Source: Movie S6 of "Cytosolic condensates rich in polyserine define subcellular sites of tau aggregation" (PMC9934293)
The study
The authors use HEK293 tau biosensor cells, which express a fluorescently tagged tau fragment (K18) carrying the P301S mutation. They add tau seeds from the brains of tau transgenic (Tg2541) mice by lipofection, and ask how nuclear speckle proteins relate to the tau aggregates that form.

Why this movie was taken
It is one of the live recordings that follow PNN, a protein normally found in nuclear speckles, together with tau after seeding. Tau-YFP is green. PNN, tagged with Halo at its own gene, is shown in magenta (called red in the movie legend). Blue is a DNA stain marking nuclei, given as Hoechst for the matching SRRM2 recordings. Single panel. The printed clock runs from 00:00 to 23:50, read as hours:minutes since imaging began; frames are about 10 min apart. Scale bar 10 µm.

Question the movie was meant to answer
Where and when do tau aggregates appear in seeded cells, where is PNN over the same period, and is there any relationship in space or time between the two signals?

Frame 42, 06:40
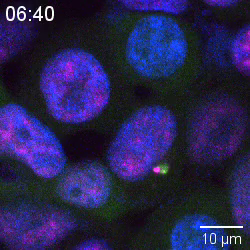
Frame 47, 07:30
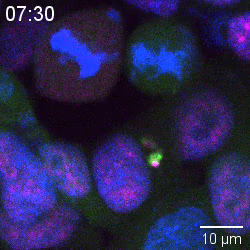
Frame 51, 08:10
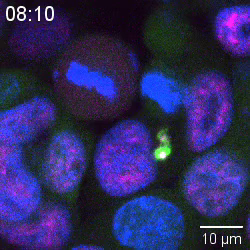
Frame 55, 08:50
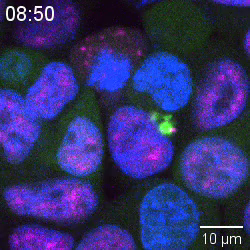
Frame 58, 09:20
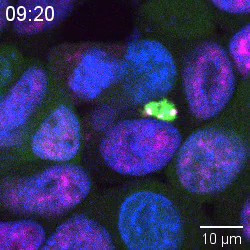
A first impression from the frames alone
A second PNN body in the same cell appears to gain tau later, repeating the PNN-first order. Seen: at 07:10-07:30 a faint strand above the compact focus carries PNN signal with only weak tau. By 08:00 a distinct PNN body sits there with tau around it, and by 09:20 the strand is a tau-bright arm joined to the core. Inference: the inclusion may form by sequential conversion at separate PNN bodies that then merge, rather than by outgrowth from one nucleus. Growth of the arm out of the core, or tilting of an existing arm into the plane, would look similar.

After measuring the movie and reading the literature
Tau reaches other PNN bodies after the first
In one cell, at least two small bodies of the speckle protein PNN gained strong tau signal only after tau had begun to clump next to another body, but the movie cannot show whether these later bodies started their own clumps or were reached by the first one.

What cannot be shown comes first. The movie has one plane every 10 minutes, no labelled seeds, and a gap at frames 41-44 where the key spot is not visible. It therefore cannot decide whether later PNN bodies start their own tau deposits or are reached by the first.

What is seen, in 1 of 1 cell: two to four cytoplasmic PNN bodies exist at 03:50-04:40, before any visible tau. Tau appears beside one of them at about 05:30-05:50, as a short tail. A fainter PNN spot lies 4.3-4.8 µm from the tau core at frames 39, 40 and 45, and a sharp, tau-wrapped PNN body sits in the arm at 49-52. Its tau/PNN ratio goes from 0.10-0.50 (to frame 47) to 0.7-0.96, against 0.05 ± 0.07 for PNN-only bodies.

Several measurements weaken the first reader's account. Tau at the spot before frame 48 is within 4-15% of random cytoplasm, so it is neither present nor absent with confidence. The spot blurs at 46-48 and sharpens at 49, so part of its appearance is focus. The arm between spot and core becomes clearly tau-positive in the same frame as the spot, 48, so no order is resolved.

A better-focused body (A) was missed. It stays tau-poor until 07:00, then its ratio rises from 0.08 to 0.99 by 07:50, while the tau edge moves from about 1.2 µm to its centre. This fits growth onto the body, but the two measures share one signal and the distances are a few pixels.

Other movies are mixed. In S4, 2 of 2 bodies in one outlined cell gain tau in turn, without a visible bridge until later, which favours separate starts. S1 shows staggered onset across a division. In S7 most PNN spots in a cell with a deposit stay tau-poor, so conversion of every body is not a rule.

I put growth onto neighbours at 60%, separate starts 28%, focus or tilt alone 12%, for this cell only. The source paper already shows the cell in Fig. S3A and the two-body sequence in Fig. 4C, without discussing order in the passages read. The nearest follow-up (PMC12926022) places seeds inside such bodies. What remains is a per-body timing in one cell, so interest is low.

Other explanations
1. Separate later start at another PNN body, then merging (first reader; about 28%). For: PNN-rich, tau-poor spot 4.3-4.8 µm from the core at 39, 40, 45; S4 does it in 1 cell: left body green 73 to 84 at frames 349-361 and 156 at 385; right 77 to 90 at 397-409 and 155 at 469; visible bridge at 589-605. Against: no frame shows a clear isolated tau focus at the arm spot; in S7 most bodies in a cell with a deposit stay tau-poor. S4 is not clean either: thresholded connection comes and goes (present at 625, 637, 685-709, absent at 649-673), right-body green falls from 173 to 111, and tau there begins partly as a strand beside the body.
2. Only tilt or focus of an existing arm (about 12%). For: blur at 46-48 and 3.6-fold red rise 48 to 49. Against: the G/R rise, unless the two channels focus at different depths, which is not excluded.
3. Channel bleed alone: rejected for PNN into green (reference 0.05). Red at about 115-137 in saturated tau areas means late diffuse red is not evidence of PNN bodies.

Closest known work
Nearest: PMC9934293 (source, opened). Same: same cell in Fig. S3A; Fig. 4C pictures two bodies gaining tau in turn and then joining. Left as new: only the per-body timing measured here in 1 cell.
PMC12926022 (opened, passages): labelled tau seeds localise in SRRM2+ and PNN+ MIGs and CSs before local growth, which supports separate starts; order among several bodies not found in the passages read.
PMC12773705 (opened, passages): polyserine assemblies enrich tau in human neurons; no order between bodies found.
PMC6322900 (not opened; search text only): polyglutamine clusters form and some then assemble; other protein, a lead only.

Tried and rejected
Straight spot-to-core line missed the curved arm; replaced by brightest path. Per-pixel standard errors overstated significance because noise is correlated; replaced by random-spot nulls. Distance to tau peak for body A was misleading (1.69 µm at frame 47 with G/R 0.51), so distance to the tau edge was measured. Automatic spots lost identity at 41-44; positions were set by hand. A check counts on S7 include nuclear speckles and noise at later frames, and its detector missed the brightest deposit at frames 54-56 (visible), so they are rough. Frame differences at frames 21-66 (18-33) show no repeats or splices there. Core green saturates from about frame 49.

